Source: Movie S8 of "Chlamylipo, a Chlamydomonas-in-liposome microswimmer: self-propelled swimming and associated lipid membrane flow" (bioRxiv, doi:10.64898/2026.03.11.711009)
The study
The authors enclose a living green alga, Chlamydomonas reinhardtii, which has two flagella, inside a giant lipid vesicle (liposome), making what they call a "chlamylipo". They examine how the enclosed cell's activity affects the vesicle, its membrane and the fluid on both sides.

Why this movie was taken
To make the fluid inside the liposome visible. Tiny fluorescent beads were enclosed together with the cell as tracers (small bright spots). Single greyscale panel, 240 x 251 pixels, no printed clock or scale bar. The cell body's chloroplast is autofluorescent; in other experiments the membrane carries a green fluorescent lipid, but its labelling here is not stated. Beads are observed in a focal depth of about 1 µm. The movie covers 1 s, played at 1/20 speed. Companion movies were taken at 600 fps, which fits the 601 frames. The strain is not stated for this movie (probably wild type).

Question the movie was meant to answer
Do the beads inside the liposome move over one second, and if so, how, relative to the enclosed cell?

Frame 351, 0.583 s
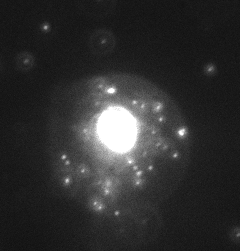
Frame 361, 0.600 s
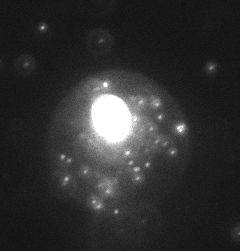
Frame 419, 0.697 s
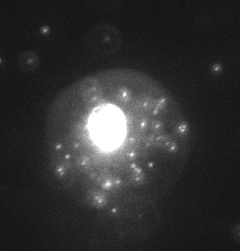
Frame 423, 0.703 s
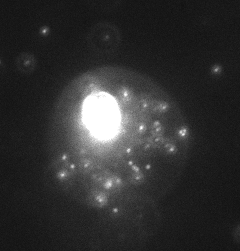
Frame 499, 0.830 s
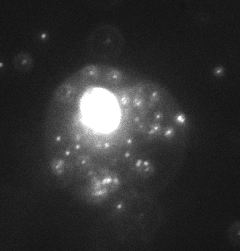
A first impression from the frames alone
A thin hazy arm links the cell apex to beads at the membrane and may be a flagellum made indirectly visible. Seen: near 0.703-0.713 s a narrow haze extends from the leading pole toward the membrane. At 0.742 s it is a curved, line-like band running from the apex to two beads at a membrane corner. Earlier notes treat the flagella as wholly unseen. The timing overlaps the companion clip labelled flagellar plane (about 0.73-0.79 s). Inference: beads adhering to a flagellum, or chloroplast light scattered by it, could outline it. Alternatives are a row of blurred beads, a membrane fold, or streaking of one fast bead within an exposure.

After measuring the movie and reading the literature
Hazy arm is probably a file of beads
The thin arm that seems to join the enclosed alga to its vesicle wall is most likely a short-lived row of separate tracer beads near a working flagellum, rather than the flagellum itself.

What could not be tested comes first: there is no label on the flagella, and the illumination of Movie S8 is not stated. The event is also single: about 5 of 80 strokes in one vesicle, with no independent repeat, because Movies S6 and S7 are clips of the same recording.

Something does reach out from the front of the alga between frames 419 and 457. When the cell body is furthest back, a short arm lies between cell apex and membrane, and at frames 441-449 two beads sit at its outer end beside a membrane corner. Closely viewed, it is four or five bead-like spots rather than a line. In 4 of 4 measured frames, brightness between spots falls near background (-9 to +6, peaks 41-62), as between 18 unrelated bead pairs. Flagella in dark-field Movie S5 stayed above background in the four lines that hit them.

Motion gives mixed evidence. The near-apex spot moves only 2.8 pixels while the cell moves 9.6, so it is not carried by the cell as a flagellar base would be; it may simply be covered and uncovered by the cell's saturated glow. But the mid-arm bead moves 9.1 pixels and swings 35-48 degrees about the apex each stroke, backwards as the cell goes forwards. That is what a flagellum would do, or what strong flow beside one would do. Its distance to a corner bead falls from 18.7 to 10.1 pixels in one stroke. This argues against a fixed repeating shape, yet it lies at the extreme of 33 ordinary bead pairs (median ratio 1.01), so this bead is not merely drifting.

Chance files do occur. A simple detector finds three or more aligned spots in 8 of 80 strokes, four of them outside this event, and misses two of the clearest arm frames. A ridge score did not single out the arm.

A membrane bulge of about 6-10 pixels appears at the cell-back phase and passes the arm's outer end. The paper attributes such bulges in Movie S5 to flagella. That a flagellum works close by, and drives the mid-arm bead, is inference.

The paper reports the bead circling and plots tracks from this recording (Fig. 4) but, in what I read, does not mention the arm. It already shows flagella directly. I found no comparable report in four searches. I favour a transient bead file at about 75%, with a bead pushed or carried by a flagellum at about 15%.

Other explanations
1. One or more beads, especially M, stuck to or pushed by a flagellum: about 15%. For: 35-48 deg swing in step with the stroke; bulge at the outer end; unusual shortening of the chain. Against: near-apex spot does not ride with the cell; M's distance from the apex varies about 1.6-2 fold within strokes, and its distance to the corner differs between similar phases. Chord lengths on a bending flagellum also change within a stroke, so only the same-phase change counts, and brief contact is not excluded.
2. Light scattered by the flagellum itself: about 4%. Against: gaps at background level in 4 of 4 frames. A faint flagellum under the haze is not excluded; the ridge score could not test it.
3. Membrane fold: about 4%. For: a corner at the outer end. Against: no bright rim here; a fold should not break into bead-sized spots.
4. One bead streaked in an exposure: about 2%. Against: 4-5 spots coexist in one frame, though the outer bead is elongated at 457.

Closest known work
Nearest: PMC13333194 (opened in passages), published version of the source. Same: stroke-rate bead circling, dark-field flagella pushing membrane protrusions. Left as new: only a description of one bead file next to such a bulge.
PMC9407364 (opened in passages): E. coli in giant vesicles extrude membrane tubes coupled to flagella. Same: flagella deforming a vesicle from inside. Differs: lasting tubes holding bacteria.
PMC3679542 (abstract only): Chlamydomonas flagellar surface adhesion and gliding; makes adhesion possible in principle.
PMC10004597 (abstract only): theory of beads driven by isolated Chlamydomonas flagella; attached beads are a known system.

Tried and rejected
First membrane outline locked onto cell and beads; the outer-threshold outline follows the rim by eye but has point failures near 0 deg. First S6/S7 matching used a wrong crop; redone in a check. The two corner-bead tracks merge after frame 445, so late corner values are unreliable. Ridge score dominated by beads: arm frames 17-41 at their best angle, some of these away from the arm, movie median 17.7, 90th percentile 40.6. My earlier hand estimate of about 30 deg for M's swing was too low and is replaced by 35-48 deg. The 78 Hz stroke is faster than roughly 52 Hz read from Fig. 3; not pursued.

